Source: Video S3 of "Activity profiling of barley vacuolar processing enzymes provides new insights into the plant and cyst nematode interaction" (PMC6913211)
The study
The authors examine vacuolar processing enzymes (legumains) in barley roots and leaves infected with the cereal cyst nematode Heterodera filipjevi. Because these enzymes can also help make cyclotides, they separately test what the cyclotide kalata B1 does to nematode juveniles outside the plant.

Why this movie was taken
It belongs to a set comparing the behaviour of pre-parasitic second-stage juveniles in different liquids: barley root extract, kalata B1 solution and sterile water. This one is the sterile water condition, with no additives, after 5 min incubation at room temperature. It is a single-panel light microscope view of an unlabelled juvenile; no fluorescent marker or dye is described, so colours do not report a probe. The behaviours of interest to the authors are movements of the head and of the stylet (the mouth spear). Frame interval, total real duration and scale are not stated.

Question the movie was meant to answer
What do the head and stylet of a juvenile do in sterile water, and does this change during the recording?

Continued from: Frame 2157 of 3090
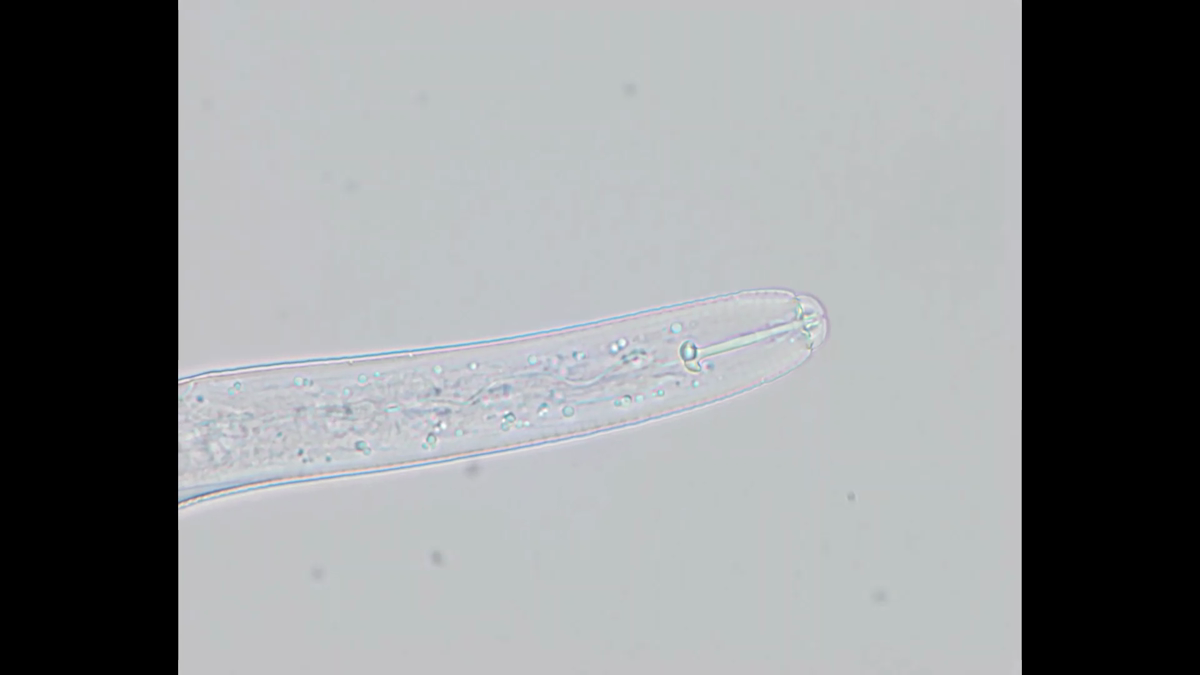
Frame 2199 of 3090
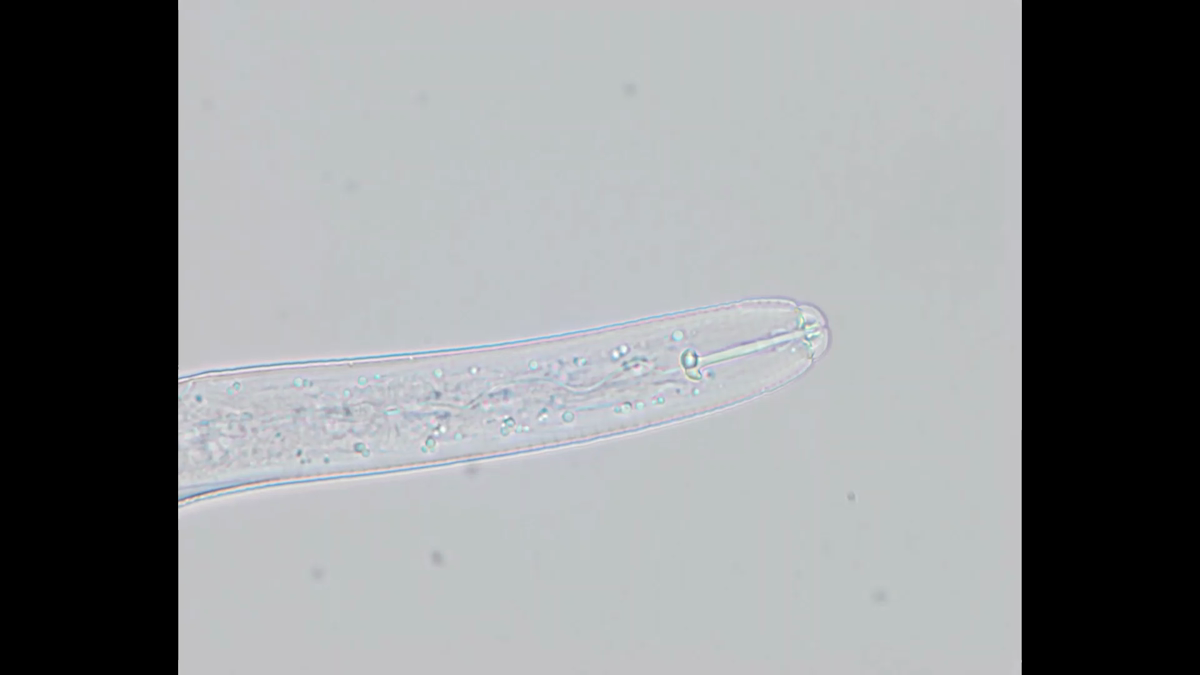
The juvenile is in a quieter phase, making one slow, small head movement instead of another broad sweep. The head holds almost still, then drifts sideways by less than a tenth of the body width and nearly stops, while the trunk farther back stays in place or tilts very slightly the other way. Relative to the fine notch presumed to be the excretory pore, the drift is probably dorsal, so the ventral return seen before has ended and is not carried further. The gentle bend behind the head opens a little. This could be weak dorsal shortening, or ventral muscles relaxing while body pressure and the elastic cuticle straighten the anterior body. Such a small shift cannot separate the two, and it shows neither a travelling wave nor useful progress.

With the knobs and shaft in focus, the stylet is clearly retracted. Its knobs and the nearby droplets move together with the head, and the pharyngeal lumen keeps its slack, so the spear is carried along without any visible thrust.

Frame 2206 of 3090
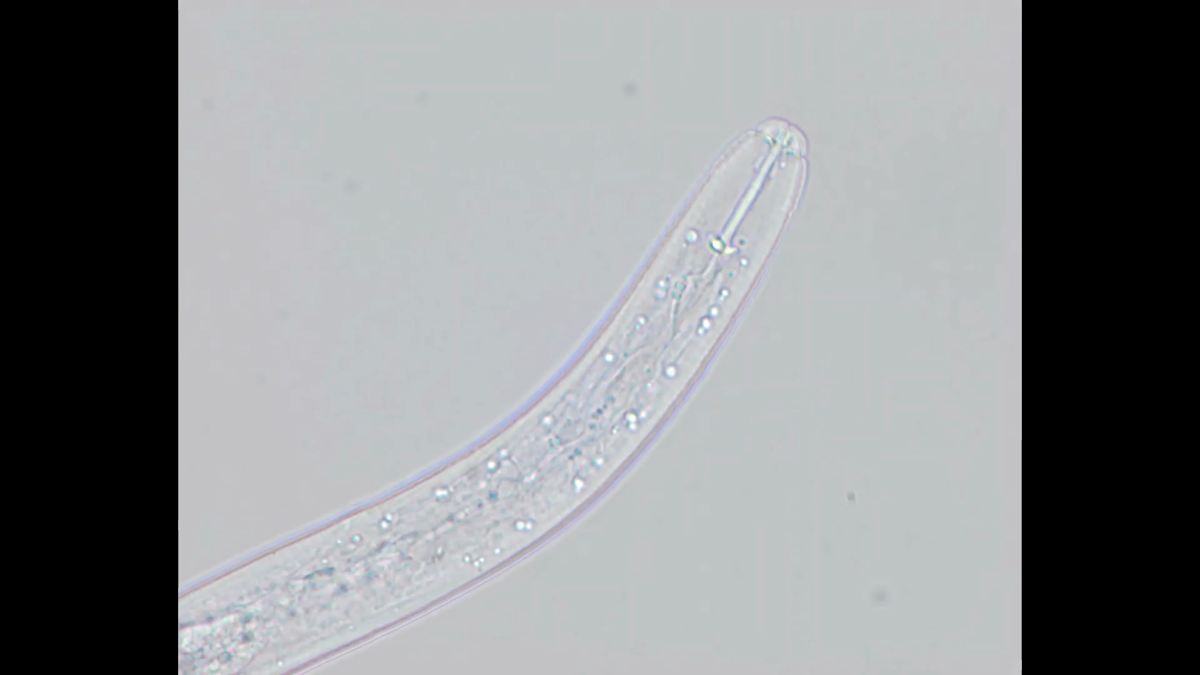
The juvenile now holds a strong bend toward its presumed ventral side: the head points about 45° from its former direction, and the trunk is tilted too. Droplets around the stylet knobs keep their sides, so the body has bent without rolling, probably with ventral muscles shortened and dorsal muscles relaxed. Nearly the whole change, including a shift in focus, appears within two frames, after which the animal turns back only slowly. As at the earlier sudden change from a dorsal to a ventral bend, there are no intermediate postures, and sweeps that are recorded throughout take dozens of frames. A second cut or pause in recording is therefore more likely than a sudden strike, and the turn's speed and muscle sequence cannot be read.

The whole visible trunk has also been displaced, so either the animal travelled or the stage was moved during the gap.

The stylet remains retracted, with knob-to-lip distance unchanged, on both sides of this jump; any probing during a gap would be unseen.

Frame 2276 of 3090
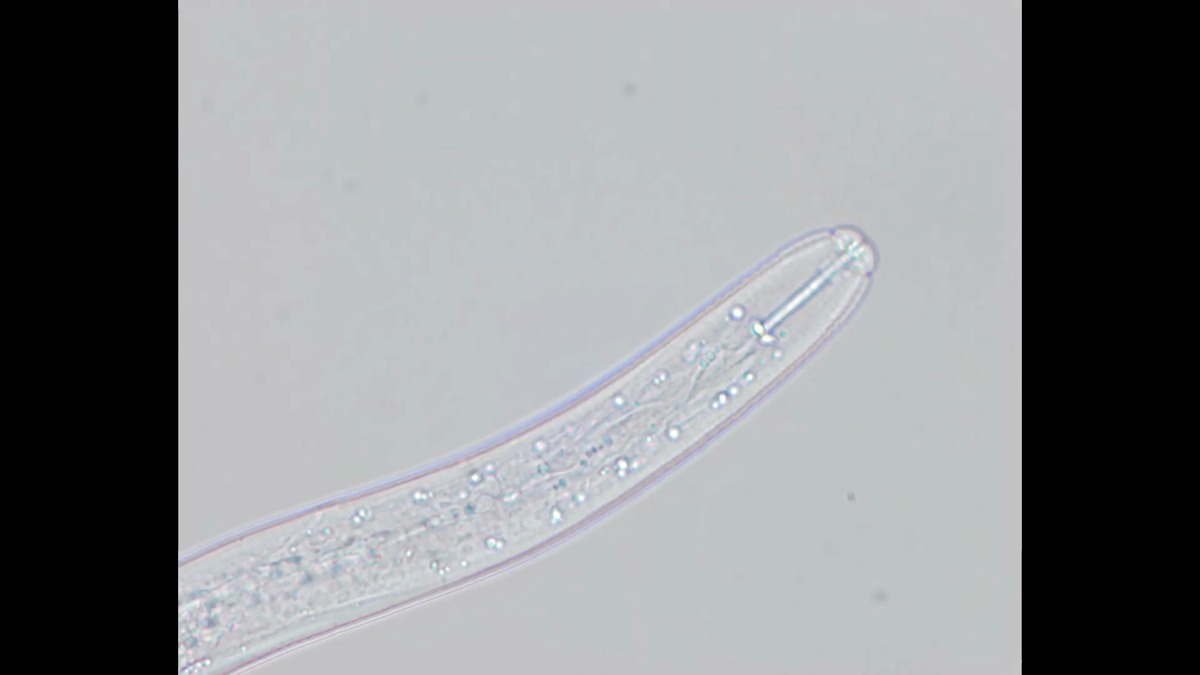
The juvenile is relaxing out of its strong ventral bend: the head turns back about 20° toward the presumed dorsal side, quickly at first and then at a slow, fairly even pace. The trunk near the rear of the view tilts about 10° the same way. About half of the head's turn therefore comes from opening of the bend behind the head, and the rest from a swing of the body that carries the head with it. Ventral muscles in the bend are probably letting go, with dorsal shortening, body pressure and elastic cuticle as possible straightening forces; muscles out of view probably help to swing the trunk. The gradual pace could suit passive recoil against water drag, but does not exclude active dorsal pull.

Droplets in the trunk also slide backward by about a fifth of a stylet length, so unbending brings no advance. A small stage shift could add to this. Taking about 70 frames for this modest turn strengthens the view that the preceding two-frame jump was a recording break.

Focus on the head softens and then returns, probably from slight tilting. The stylet stays retracted, its knobs keeping their distance from the lips, so this slower phase also passes without visible probing.

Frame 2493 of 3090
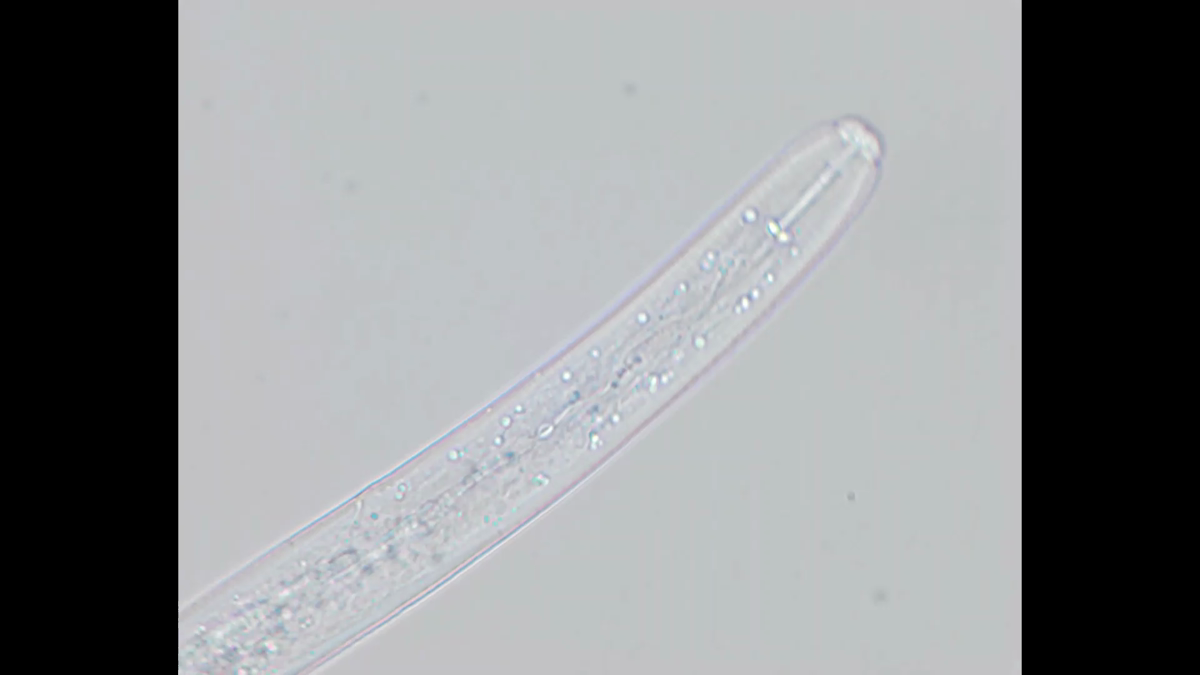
The juvenile first finishes opening its ventral bend, then reverses and swings back ventrally. The head turns about 15° dorsally and almost stops while a dorsal bend appears at the rear of the visible trunk. That rear bend then flattens as trunk and head turn ventrally together, fastest at the end, by about 20°. The trunk turns at least as early as the head, so muscles out of view probably drive much of this turn. This differs from earlier head-first turns and gives little support here for a wave starting at the head. Internal landmarks also move forward by roughly half a stylet length, possibly a small advance, although a stage shift remains possible.

The presumed excretory pore reappears on the inner flank, consistent with a ventral turn. A bright, lens-shaped body along the pharynx is probably the median bulb valve, which pumps secretions and food; no pumping is evident. The stylet stays retracted at a steady knob-to-lip distance.

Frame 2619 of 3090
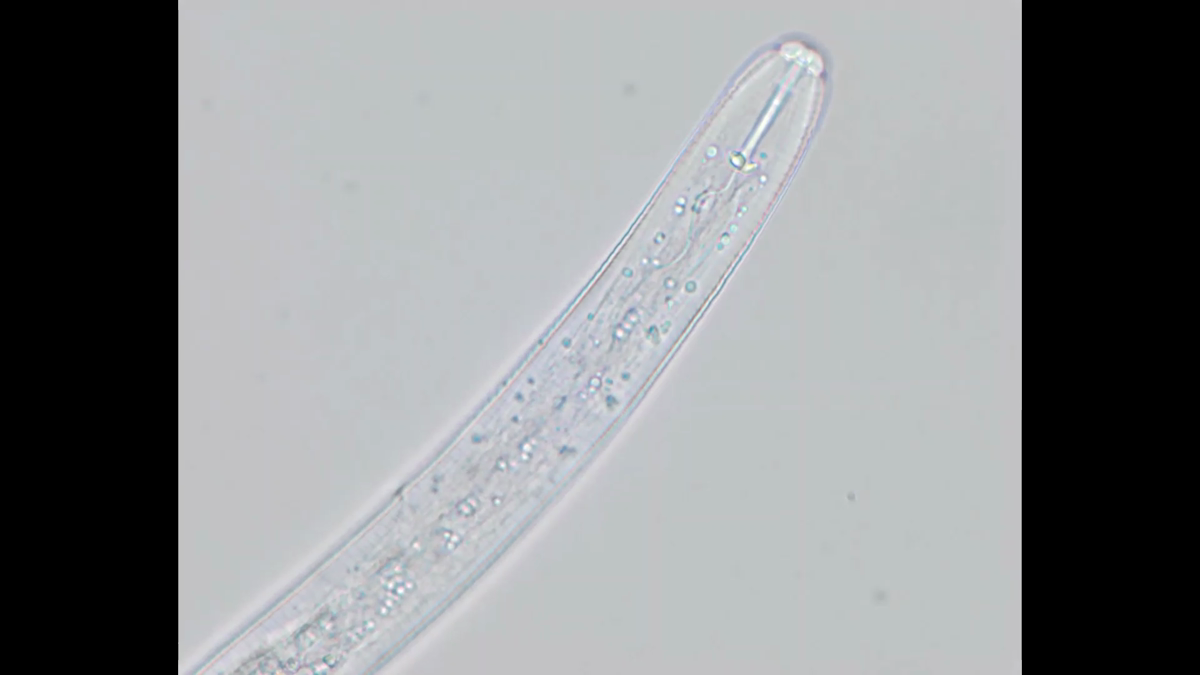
The juvenile completes its ventral turn and then nearly stops, holding a gentle ventral bend. The head turns about 10° further toward the presumed excretory pore, mostly in the first sixth of the interval, then only creeps. The trunk turns almost as much, so the bend deepens little. This again suggests that muscles out of view swing the whole anterior body, while ventral muscles here probably just maintain the curve. Head and pore also move forward by about a third of a stylet length, mostly early. That fits a small advance continuing from before, but without a landmark in the water a stage shift is not excluded.

The cuticle sharpens and the median bulb valve fades, so the focal plane changes relative to the body. It now catches the pharyngeal lumen kinking just behind the knobs, as expected of slack with the spear withdrawn. Knob-to-lip distance is unchanged: the stylet remains retracted, without visible thrusts, through both the turn and the quiet hold.

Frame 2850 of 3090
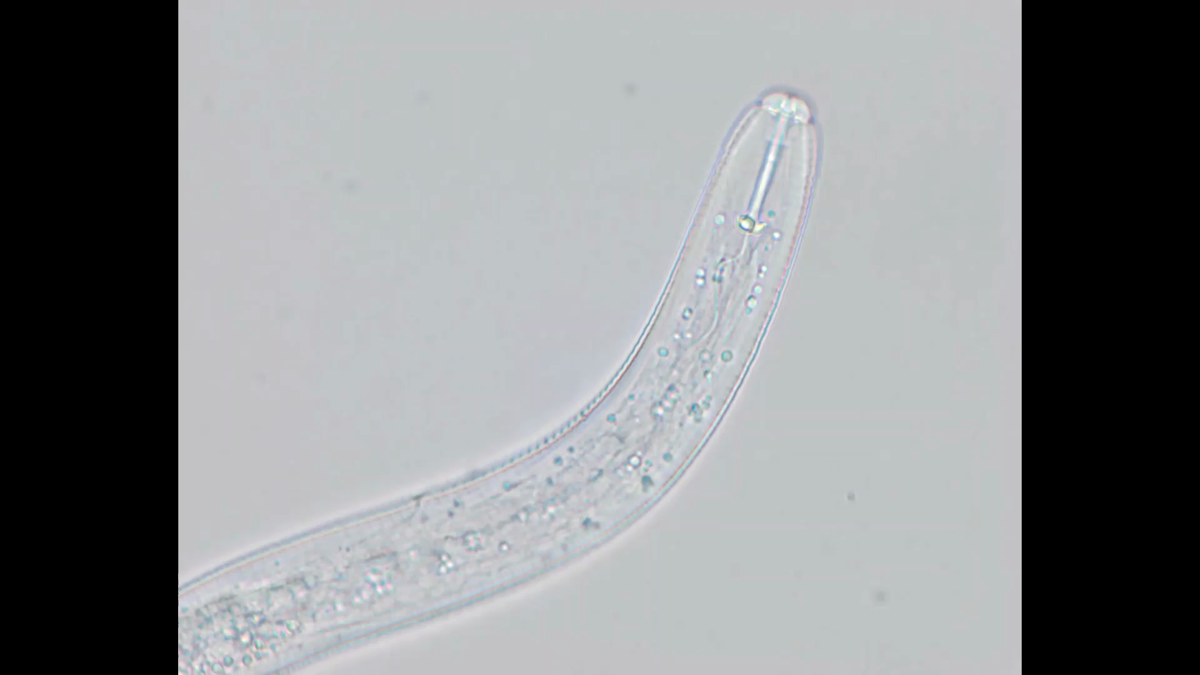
The juvenile ends its quiet hold and folds into a pronounced ventral bend between the stylet and the presumed excretory pore. The head first turns a few degrees dorsally, then reverses and swings about 15° ventrally. Meanwhile the trunk tilts the opposite way, so the two ends close around a flexing region. Ventral muscles there are probably shortening while dorsal muscles relax; this fits local contraction better than the earlier whole-body swing from behind. Droplets keep their sides, so the body bends without rolling, and the inner flank finally shows beaded annulations, as expected of compressed cuticle.

A mild dorsal bend appears late at the visible rear, remaking an S. That suggests alternating muscle activity, but the deep bend stays in place, so no travelling wave is shown. The head draws back by under half a stylet length while the pore moves slightly forward, mainly because folding shortens the span.

The stylet stays retracted: knob-to-lip distance is steady and the pharyngeal lumen remains slack, so even strong bending brings no visible probing.

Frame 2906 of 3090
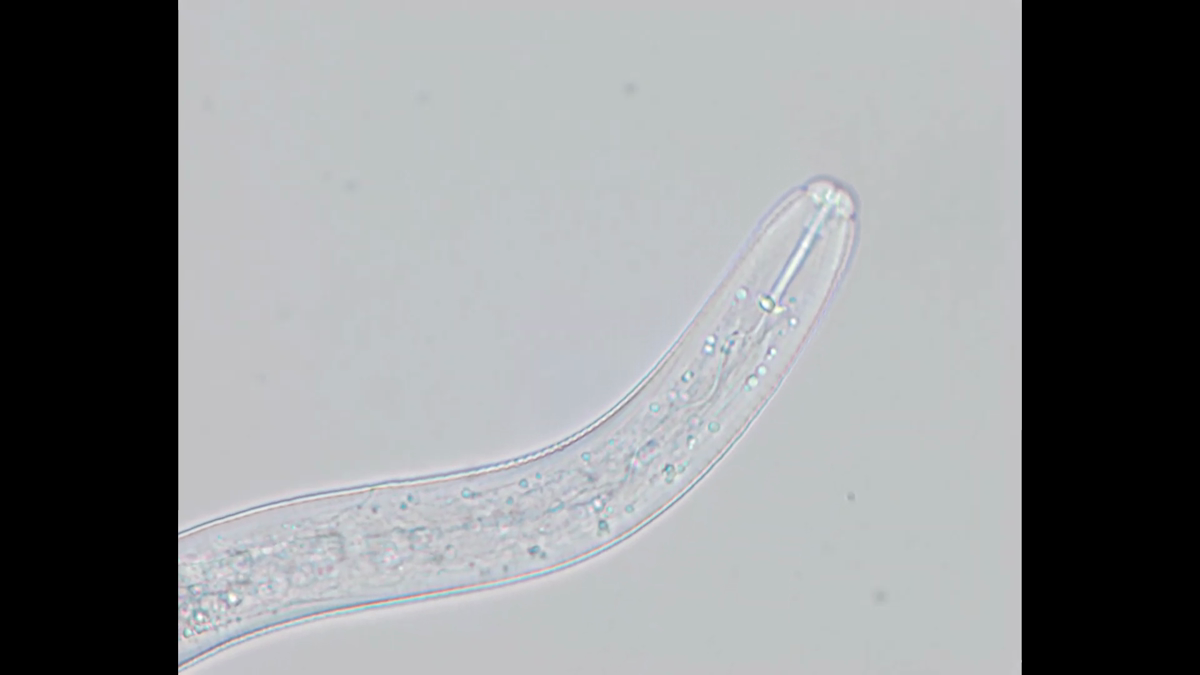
The juvenile swings its head back about 12–13° toward the presumed dorsal side, but keeps the ventral fold behind the stylet nearly as deep as before. The trunk just behind that fold turns by a similar amount and at about the same time. Ventral muscles in the fold have therefore probably stayed shortened while a region farther back moved the whole anterior body. The likely source is the dorsal bend at the visible rear, which deepens steadily. Dorsal muscles there probably shorten, though muscles out of view could contribute.

The turn starts slowly, then proceeds unevenly and eases at the end. The S is now stronger, which supports opposite muscle activity in neighbouring regions. However, the ventral fold does not clearly move backward past internal landmarks, so no travelling wave is shown. Trunk droplets slide backward by roughly a third to half a stylet length, so there is no forward progress, although a stage shift could contribute.

The stylet remains retracted: knob-to-lip distance is unchanged and the pharyngeal lumen still winds behind the knobs, so this turn also passes without visible probing.

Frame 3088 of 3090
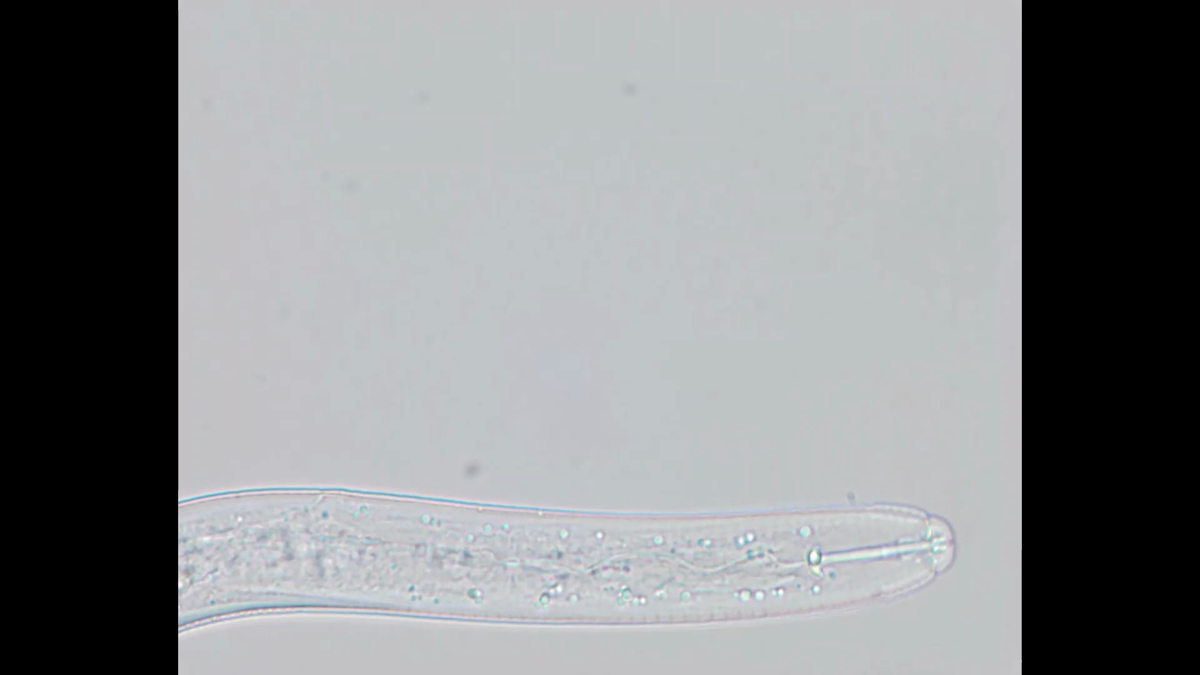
The juvenile opens its deep ventral fold and swings the head about 50° toward the presumed dorsal side, ending nearly straight in front. The turn is fast at first, slows to a near pause with a slight ventral return, resumes, then almost stops. The trunk near the presumed excretory pore turns only about 10–15° the same way, so most of the swing comes from unfolding. Ventral muscles in the fold are probably letting go, aided by dorsal shortening or elastic recoil. The dorsal bend near the pore persists, with no clear backward travel.

The lips reach forward because the body unfolds; the pore slips back about a third of a stylet length, so there is no clear advance.

The stylet stays retracted at the same knob-to-lip distance, ahead of a winding pharyngeal lumen. Across these views, head activity in sterile water fluctuates without lasting decline and no stylet thrust is seen, although brief thrusts between views cannot be excluded.

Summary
The *H. filipjevi* juvenile moves its head by shortening body wall muscles on one side against internal pressure and elastic cuticle. Its stylet needs separate protractor muscles, so the head can move while the spear rests.

The head swings about 50° out of its first bend by frame 99, then sweeps both ways to about frame 757. Smaller swings of roughly 5–7° follow to frame 1016, and small adjustments with one slow dorsal drift continue to frame 1499. A dorsal swing of about 15° comes next. The recording probably breaks between frames 1693 and 1699, where a dorsal bend is suddenly replaced by a ventral one, and again by frame 2206. The two-stylet-length slide around frame 1750 is probably a stage movement. Between the breaks the head sweeps about 45° dorsally and returns by about 17° before frame 2157. Slower turns and a hold follow the second break to frame 2619, then a deep ventral fold by frame 2850, which opens in a roughly 50° dorsal swing by frame 3088.

Some turns begin at the head and others seem driven from farther back. No clear net progress can be shown, because the fixed specks lie in the optics and the stage was probably moved. The stylet is retracted wherever it can be seen, and lipid-like droplets persist. Real durations are unknown.

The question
In sterile water the head bends and sweeps repeatedly, while the stylet shows no thrust. Head activity changes in bouts: broad sweeps (frames 1–757, 1765–2157, 2850–3088) alternate with quieter spells (757–1499, around 2199 and 2619), without lasting decline. Stylet behaviour does not visibly change: sampled every sixth frame, knob-to-lip distance stays within about 5% of its median in nearly all views, despite different postures and focus, and no tip emerges. In the root-extract movie of the same set, by contrast, a stylet tip comes out through the lips for about a dozen frames as the knobs move forward. A thrust that long should have shown here if frame rates are similar.

The movie answers clearly for head movement in this animal, and fairly well for the stylet. Very short thrusts, thrusts in the few defocused frames, or thrusts during the probable breaks could still be missed. One juvenile, with no time scale, cannot give rates or establish the effects of root extract or kalata B1.

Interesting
1. Anterior bends may have more than one driver. Head-first turns (frames 624, 1100) contrast with turns shared by the trunk (2493, 2619) and a local fold that persists while the region behind moves (2906). This could mean semi-independent control of neighbouring muscle regions. Confidence is moderate for the patterns, low for control. Whole-body timed tracking, ideally with muscle calcium imaging if feasible, would test it.

2. The pharyngeal lumen winds behind the knobs (frames 197, 624, 3088). It may store the slack needed for stylet thrusts. Confidence is high for the winding, moderate for the function. Inducing thrusting with serotonin, a known activator in the potato cyst nematode (PMC7556481), and measuring lumen straightening would test it.

3. Quiet spells are followed by renewed bending. A slow dorsal drift of about 8° ends in a quicker ventral swing and then a dorsal one (frames 1180–1580), and a near-still hold ends in a deep fold (2619–2850). They may reflect spontaneous switching of activity that conserves lipid, or responses to light, confinement or handling of the stage. Confidence is moderate for bouts, low for cause. Long unbroken recordings of many juveniles under varied light and chamber depth, with lipid measurements, would separate these.

